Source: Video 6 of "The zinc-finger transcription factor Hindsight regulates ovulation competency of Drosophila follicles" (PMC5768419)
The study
The authors deplete the zinc-finger transcription factor Hindsight (Hnt) by RNAi in the follicle cells of mature (stage-14) Drosophila egg chambers and test follicle rupture, the release of the oocyte from its follicle-cell layer, and the signalling around it.

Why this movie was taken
It is one of six calcium recordings (control and two hnt RNAi lines, each with ionomycin or octopamine). Here, isolated egg chambers carry hnt RNAi line 2 and the calcium sensor GCaMP5G (brighter when calcium rises), both driven by FC2 (R47A04-Gal4), a late stage-14 follicle-cell driver. Single greyscale panel with several egg chambers in an imaging chamber, Zeiss Axio Zoom microscope. Methods: 0.2 frames per second, octopamine added after frame five (final 20 µM). The printed clock runs from 00:00 to 37:20, probably min:s; the file's frame count does not match 5 s per frame exactly. No scale is given.

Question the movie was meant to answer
Does the GCaMP5G signal in the follicle cells change after octopamine is added, and if so when, where and in which egg chambers?

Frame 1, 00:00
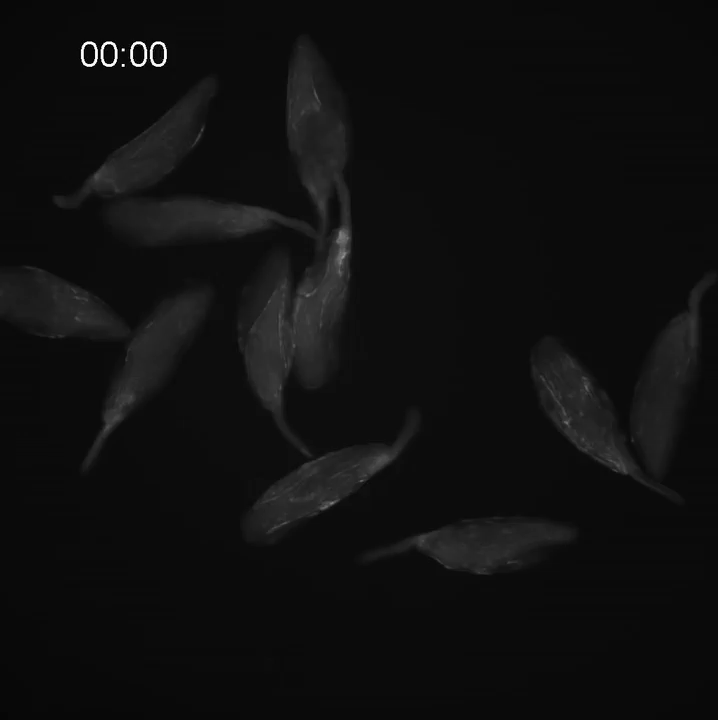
These are about eleven isolated stage-14 egg chambers, each a mature oocyte in its eggshell, still wrapped, as expected at this stage, by a single layer of follicle cells. The dorsal appendages project from the anterior end as thin stalks, so the opposite, blunter end is posterior.

In earlier work on normal ovulation, octopamine from ovarian nerves binds the receptor Oamb on mature follicle cells and raises their calcium. This activates the protease Mmp2 in posterior follicle cells, which lets the layer break there and the oocyte leave. Here the nerve input is replaced by bath octopamine, and the follicle cells are depleted of Hnt while expressing GCaMP5G. The test is whether cells lacking normal Hnt levels can still turn the hormone into a calcium rise. A lack of response could mean a missing receptor or a fault further downstream; ionomycin, used in the companion recordings, bypasses the receptor.

Before octopamine, the follicle cells appear to be at rest: every chamber is dim, with no broad bright patch at either end. Fine brighter streaks along the flanks and near some appendage bases probably mark folds or edges of the layer, or residual tissue, though local calcium cannot be excluded from one frame. Some of the faint glow is probably eggshell and yolk autofluorescence. No oocyte is visibly emerging.

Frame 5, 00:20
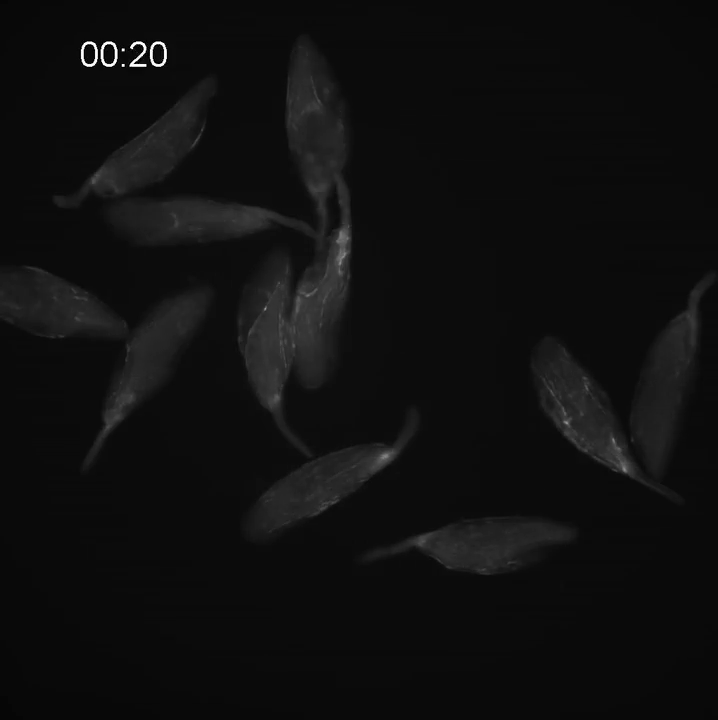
By the stated protocol octopamine goes in after the fifth frame, so these 20 s are still baseline, and the follicle-cell layer stays mostly quiet: no chamber brightens broadly and no posterior end lights up. The baseline is not completely still, though. In two chambers the GCaMP5G signal rises step by step at the anterior end, beside the base of the dorsal appendages, over the last 10 s or so. In one of them, fine streaks along the flank and toward the posterior fade meanwhile. A short arc also appears midway along another chamber.

Such small patches are probably spontaneous calcium changes in a few follicle cells, independent of added hormone, though a slight roll or focus shift could contribute, especially where streaks fade. Because some streaks change within seconds, fixed folds or residual tissue no longer explain all of them. A real octopamine response must therefore exceed this local flicker. No oocyte is emerging.

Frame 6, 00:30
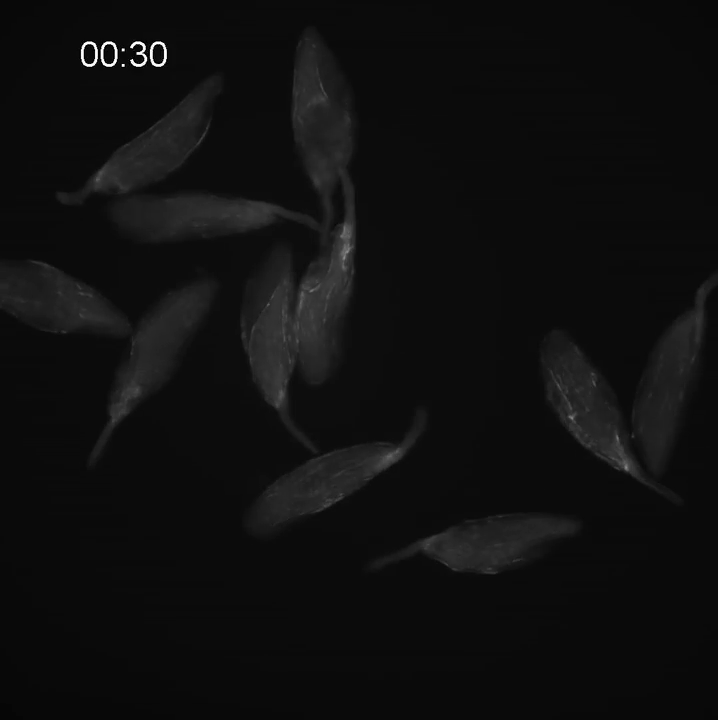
The follicle cells have probably just met octopamine, but they show no broad calcium rise. Most chambers shift or pivot slightly in the same general direction, as expected if fluid was added after the fifth frame. That fits the stated protocol, though the movie does not mark the addition. GCaMP5G stays low over the main body of every chamber, and no posterior end lights up.

The local signals weaken rather than spread: the arc midway along one chamber is gone, and the patch beside one appendage base dims. The arc's short life suits a brief calcium event in a few follicle cells, but the chambers have just moved, so tilt or focus could also explain both losses. Other anterior patches and flank streaks persist.

A few seconds is too short to call this a failed response, because the hormone must still mix, reach the cells and act through any Oamb receptor present. No oocyte is emerging.

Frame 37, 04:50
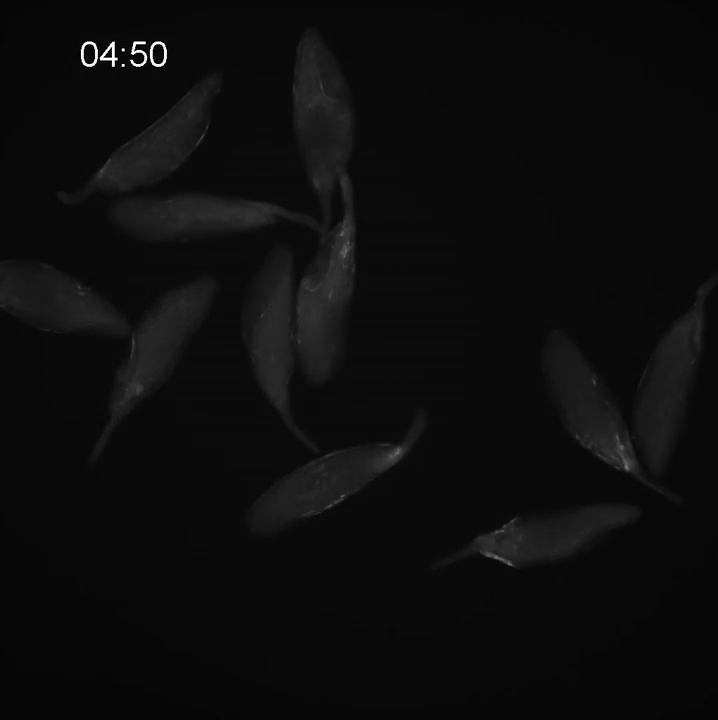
The Hnt-depleted follicle cells show no broad calcium rise more than four minutes after octopamine should have arrived. This silence does not yet mark a failed response: in earlier work, normal follicle cells needed about six minutes after octopamine to brighten in culture [PMC4608792]. GCaMP5G in fact drifts down over the body of most chambers, by up to about 40% since the start, as small baseline signals and flank streaks fade. One anterior patch beside an appendage base strengthens early and then weakens without spreading, much like the baseline flicker. Falling spontaneous activity probably explains part of the dimming, with focus and bleaching contributing.

In the chamber that drifts and turns, the follicle-cell layer draws back early. From about 02:00 its flank streaks withdraw from the smooth, dim posterior part, and by 04:00 a bright, stepped rim has gathered near the anterior end. This possible rupture comes before any general calcium rise, so the layer may have been damaged during isolation or already trimmed in the ovary, where normally one mature follicle at a time loses its posterior cells first [PMC4335033]. The chamber also rolls, so release of an oocyte is not established.

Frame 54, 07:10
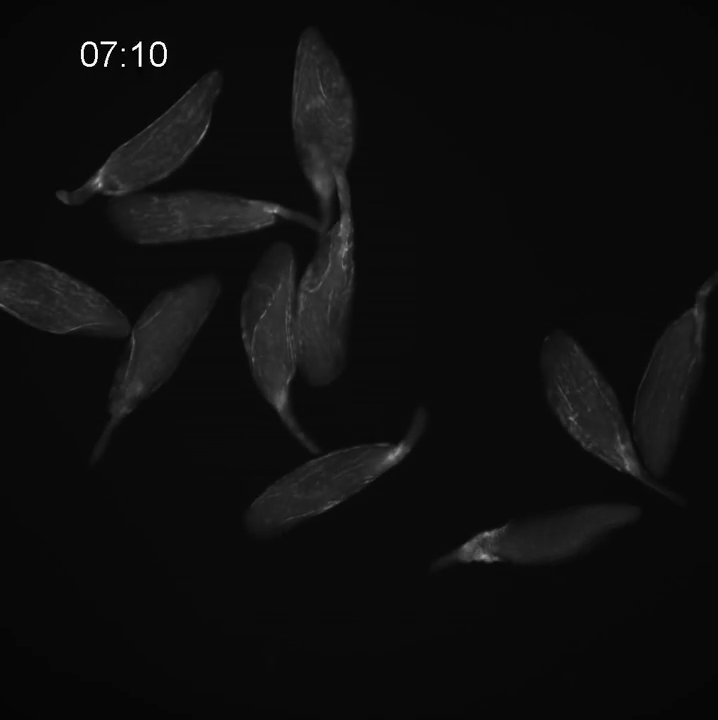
The Hnt-depleted follicle cells now show what is probably a weak calcium response to octopamine. GCaMP5G increases along the main body in most chambers from about five minutes into the recording, by roughly a fifth to a half over its low point. The timing is not abnormal: in earlier work, normal follicle cells also brightened about six minutes after octopamine in culture [PMC4608792]. What looks modest is the size, since several chambers only regain about the brightness they had at 00:00.

Chambers start at different times: two or three by about 05:15, others only after 06:00, and one dims before it brightens. This staggering argues against a lamp or exposure change, though focus and creasing may sharpen the lengthwise streaks. The signal also gathers at several appendage bases, with no posterior-led wave. Some signalling may survive incomplete depletion, although slow spontaneous activity remains possible.

In the chamber with the stepped rim, the bright tissue compacts farther toward the appendages while the body stays smooth and dim. This strengthens the case that its layer has broken and is slipping anteriorly, baring the egg, though handling damage could have caused it. The rim's summed signal nearly doubles as the other chambers brighten, so its cells may share the calcium rise.

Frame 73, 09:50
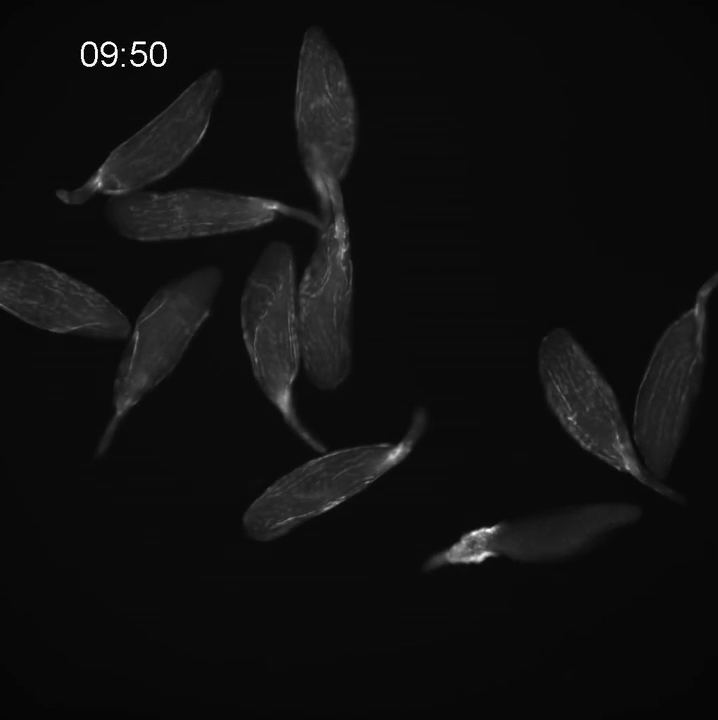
Calcium signal in the Hnt-depleted follicle cells keeps building, and a second layer opens. GCaMP5G rises further over the body of most attached layers, by about 30 to 40% in several, and more strongly at some appendage bases, with no posterior-led wave. The weak response therefore grows for at least four minutes after its start. Fine lengthwise streaks also sharpen in several chambers, probably as the layer wrinkles along the egg; focus shifts could add to this.

In the chamber left of centre, the layer opens at the posterior end between about 08:10 and 08:50. Its edge snaps back from the tip, leaving a smooth, dim, bare end beyond a stepped margin. This comes about two minutes after GCaMP5G began to rise in the same layer, and rupture of the posterior cells first is how normal ovulation starts.

The compacted layer of the other chamber gathers into a small, jagged cap that moves onto the appendage bases while the egg's posterior tip stays put, so the layer is sliding off the egg. The cap's summed signal, not just its brightness, more than doubles. Crowding alone would concentrate light without adding much, so calcium probably rises in these cells too, although tissue leaving the far side of the opaque egg would also add light.

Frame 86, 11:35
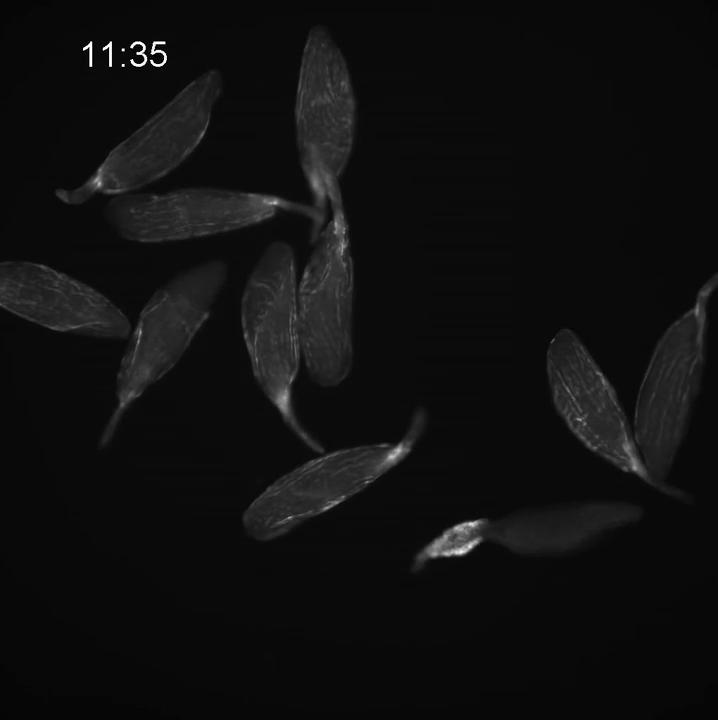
The stripped Hnt-depleted chamber has now almost completely shed its follicle-cell layer. The bright cap slides steadily off the egg's anterior end and packs into a spindle around the dorsal appendages, leaving a dim neck between cap and egg. The egg body is smooth and uniformly faint, consistent with a bare eggshell, so oocyte release here looks real, though the trigger remains unknown. The cap's summed signal now levels off, as it does in the attached layers.

The second rupture continues in the chamber left of centre. About the posterior quarter of its egg lies bare beyond the stepped edge on both flanks. The bare end and the appendages advance together while the flank edge stays nearly in place, so the egg is pushing out through the posterior opening; a small roll could contribute.

The other follicle cells show no clear further GCaMP5G rise and no wave, so the response has reached a plateau. The second rupture began while its own layer was brightening, which suits a weak calcium signal crossing the threshold for rupture in that chamber. The first began before any general rise, so calcium is less likely to have triggered it.

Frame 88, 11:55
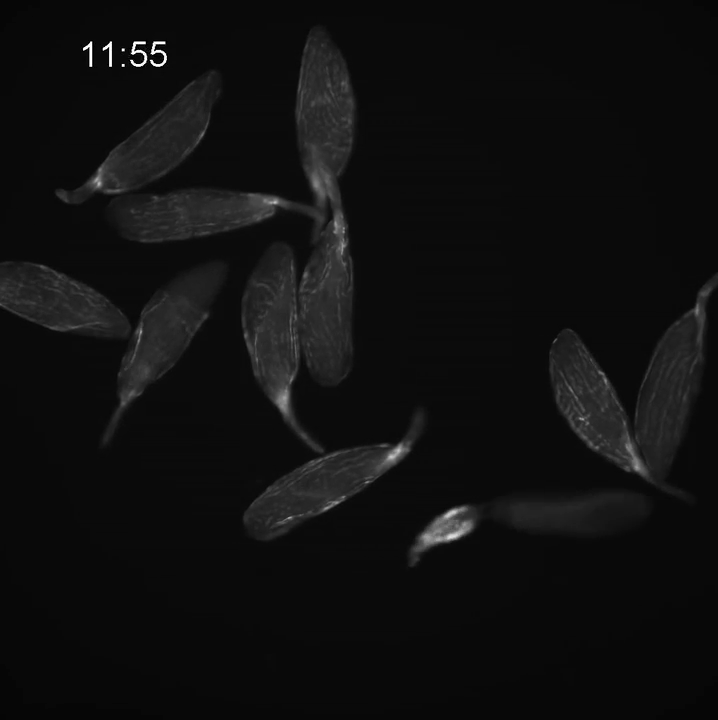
The bare egg of the Hnt-depleted chamber turns about its long axis within 20 s, carrying the cap of shed follicle cells on its appendages. Its outline changes from the curved profile of one side to a straighter, more even one, and the newly presented surface is just as smooth and faint. This supports a largely stripped egg rather than one whose remaining follicle cells were hidden from view. The layer is probably no longer holding the egg steady, although fluid flow or the cap's continued contraction could have turned it. The cap softens as it tilts and loses focus, so its small dimming cannot be read as a fall in calcium.

In the chamber left of centre, the posterior end and appendages again creep slightly past an almost stationary flank edge, weakly supporting slow escape of that egg. The other follicle cells show no new GCaMP5G rise or wave, so any octopamine response remains weak.

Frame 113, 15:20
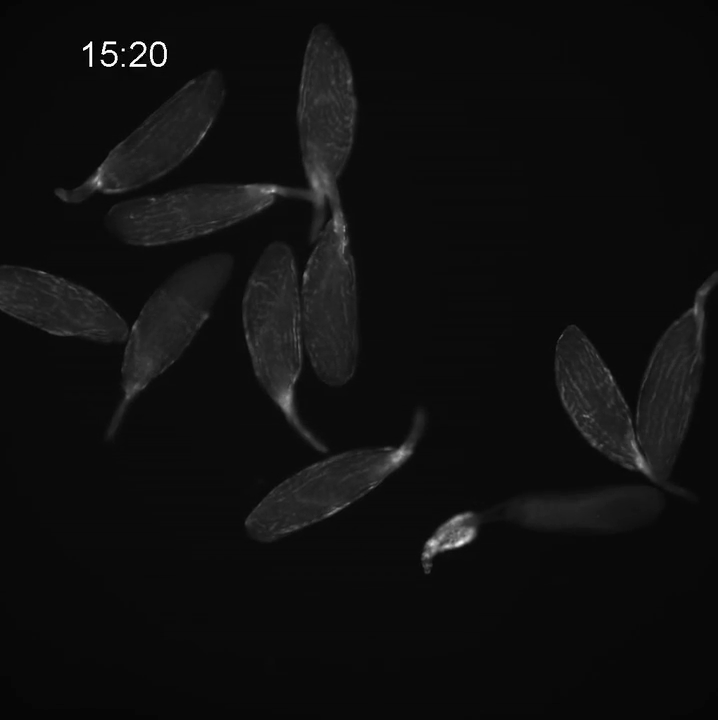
The shed follicle-cell layer of the stripped chamber keeps compacting, and now does so slowly. Its cap shortens, mostly by about 13:00, while the egg and appendages shift posteriorly past the cap's nearly stationary egg-facing edge. The neck lengthens, showing thin appendage stalks between cap and egg, so the layer is now held by the appendages alone. The sharper, beaded tissue at the appendage tip may be cells rounding up or crumpling, though better focus contributes. The cap stays bright, but its summed signal begins to fall.

In the chamber left of centre, the posterior end and appendages advance together while the stepped flank edge hardly moves. About a third of the egg is now bare, so the egg is slowly escaping through its posterior opening.

The other follicle cells stay attached, with streaks softening in several. GCaMP5G has passed its peak: in most layers the body signal drops, by up to about a fifth, although the outer far-side chamber has barely declined. The rise that began at five minutes is therefore a transient lasting several minutes, not a step toward a tissue-wide response. Bleaching, focus and smoothing of wrinkles probably contribute to the decline.

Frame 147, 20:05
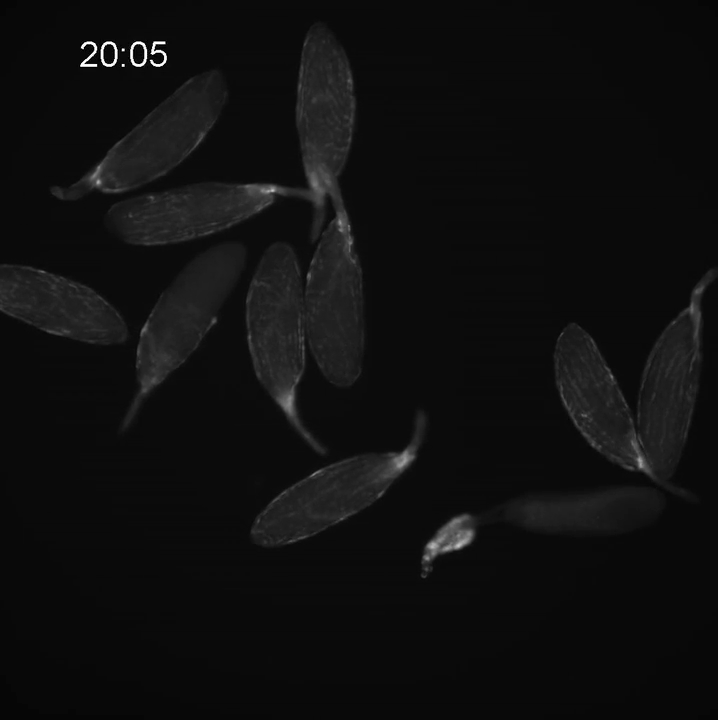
The follicle-cell layer left of centre is peeling slowly and steadily off its egg. The smooth posterior end and the appendages advance together while the stepped flank edge stays nearly still along the egg's axis, so close to half of the egg is now exposed. The layer itself shortens between that edge and the appendage base, and the remaining sleeve looks rounder and more mottled anteriorly. It is probably contracting or recoiling toward the anterior. Normal octopamine-stimulated follicles rupture in the same way, with the layer squeezed toward the appendages and about ten minutes spent on the posterior half of the egg [PMC4608792]. In this chamber, then, the mechanics of rupture look close to normal despite Hnt depletion.

No clear GCaMP5G rise accompanies this retraction. The other follicle cells stay attached, with somewhat weaker signal and softer streaks, while several chambers merely drift. The shed cap shortens only slowly and dims, so most of its compaction is behind it. Any octopamine response remains weak, and bleaching may contribute to the decline. Whether octopamine or isolation damage opened the layer is not shown directly.

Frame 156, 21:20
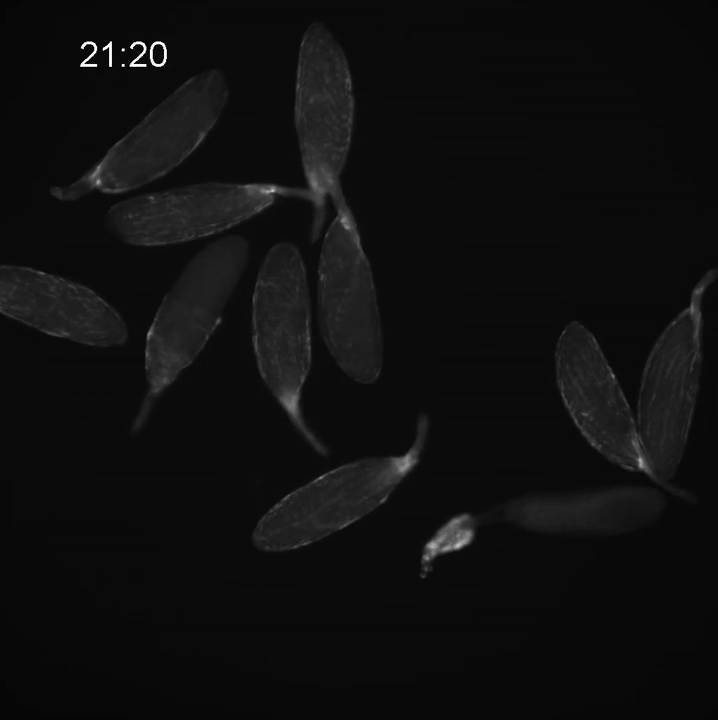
The Hnt-depleted follicle cells show no new calcium rise. GCaMP5G stays steady in the attached layers, with no posterior-led or whole-chamber wave.

In the chamber left of centre, the egg probably edges a little farther out of its follicle-cell layer: its smooth posterior tip advances slightly more than the stepped flank edge. Most of its movement this time is a steady sideways drift and turn, so this short interval adds little to the slow escape already under way.

The two chambers that had been touching along their flanks part, first creeping and then, in the last 10 s or so, swinging clear as one pivots about its appendage end. Released contact or fluid flow could explain this. The pivoting chamber also loses flank streaks and looks smoother and dimmer, but its egg does not advance from its anterior end. A roll is therefore more likely than a calcium fall, and early loosening of its layer remains only a possibility. The shed cap is essentially unchanged over this minute, as expected if its compaction is now very slow.

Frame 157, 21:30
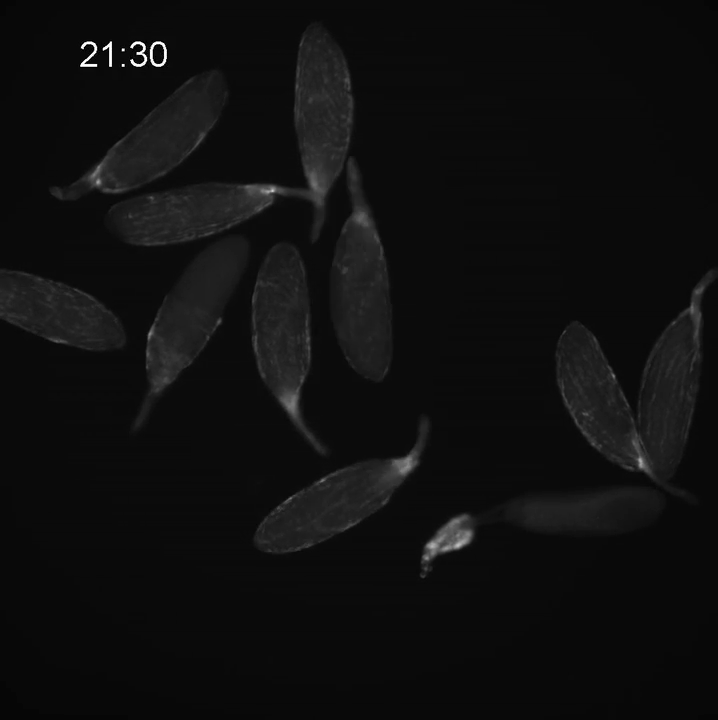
The Hnt-depleted follicle cells show no new calcium event in these 10 s; the main change is mechanical. The chamber that had begun to pivot swings free, its dorsal appendages slipping off those of its neighbour, with which they had overlapped. Its body and appendages move together, so the egg is not leaving its layer. A small bright patch passes from the flank edge onto the visible face, supporting the earlier reading that this chamber is rolling and that its lost streaks reflect a changed view rather than a calcium fall. The neighbour's appendage base dims as the overlap ends, which needs no calcium change either. The sudden release probably reflects appendages that had been caught or stuck together, with fluid flow as a possible push.

In the chamber left of centre, the exposed posterior and stepped layer edge hold their positions, as expected for slow retraction over so short a time. The other layers and the shed cap are steady.

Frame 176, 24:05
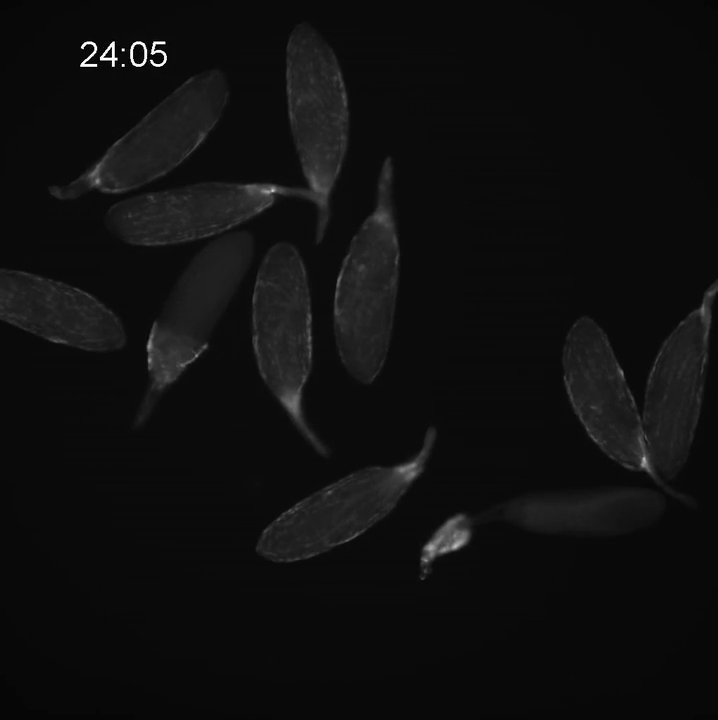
The follicle-cell layer left of centre has switched from slow peeling to faster retraction toward the appendages, leaving roughly two thirds of the egg bare. Its flank edge hardly moves until about 22:20, then travels anteriorly with growing speed, while the egg advances only slightly the other way. Earlier the egg did most of the moving; now the layer itself shortens. Having passed the egg's widest part, the sleeve can probably recoil or contract more easily along the tapering anterior end.

GCaMP5G brightens in this sleeve and along its jagged margin as it shortens, mostly in the last 25 s. Crowding of cells explains that simply, though a local calcium rise could accompany contraction; no rise clearly precedes the speed-up.

The chamber that swung free regains flank streaks by 22:20 as it turns, further supporting a roll over a calcium fall. The other layers show no new calcium rise, and the shed cap stays compact.

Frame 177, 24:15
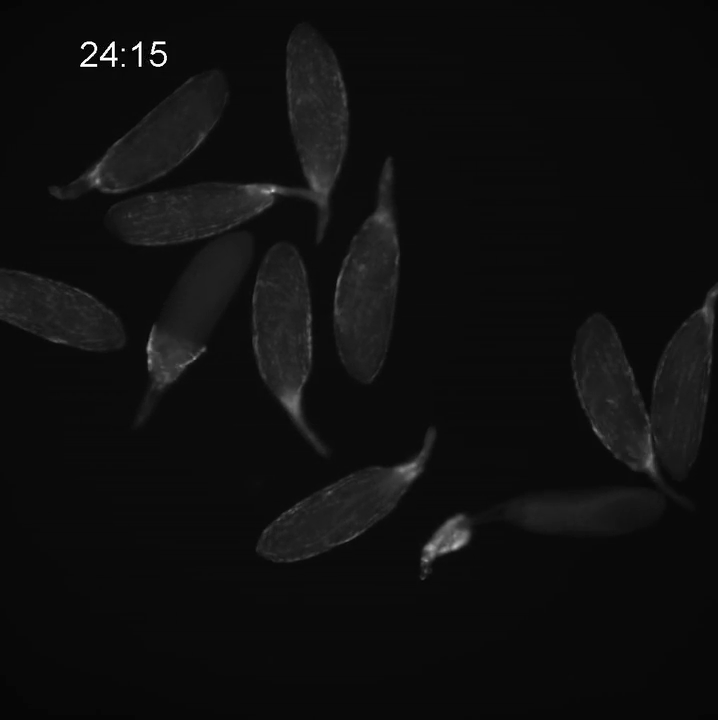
The Hnt-depleted follicle cells show no new calcium rise in these 10 s; the clearest change is mechanical, in the two far-side chambers, which still touch at their ends. The one nearer the group pivots about its nearly stationary appendage tip while its neighbour shifts slightly the same way, so they are probably pushing on each other where they touch, or drifting in the same flow. A small bright patch on the pivoting chamber crosses its face farther than the outline moves, and the bright spot at its appendage base softens. The follicle layer is therefore rolling with the egg, and this dimming need not be a calcium fall. Neither egg visibly leaves its layer.

In the chamber left of centre, the jagged layer margin creeps slightly closer to the appendages, at least on one flank, while the bare posterior stays put. Retraction probably continues, but GCaMP5G there hardly brightens further. The other attached layers and the shed cap are steady.

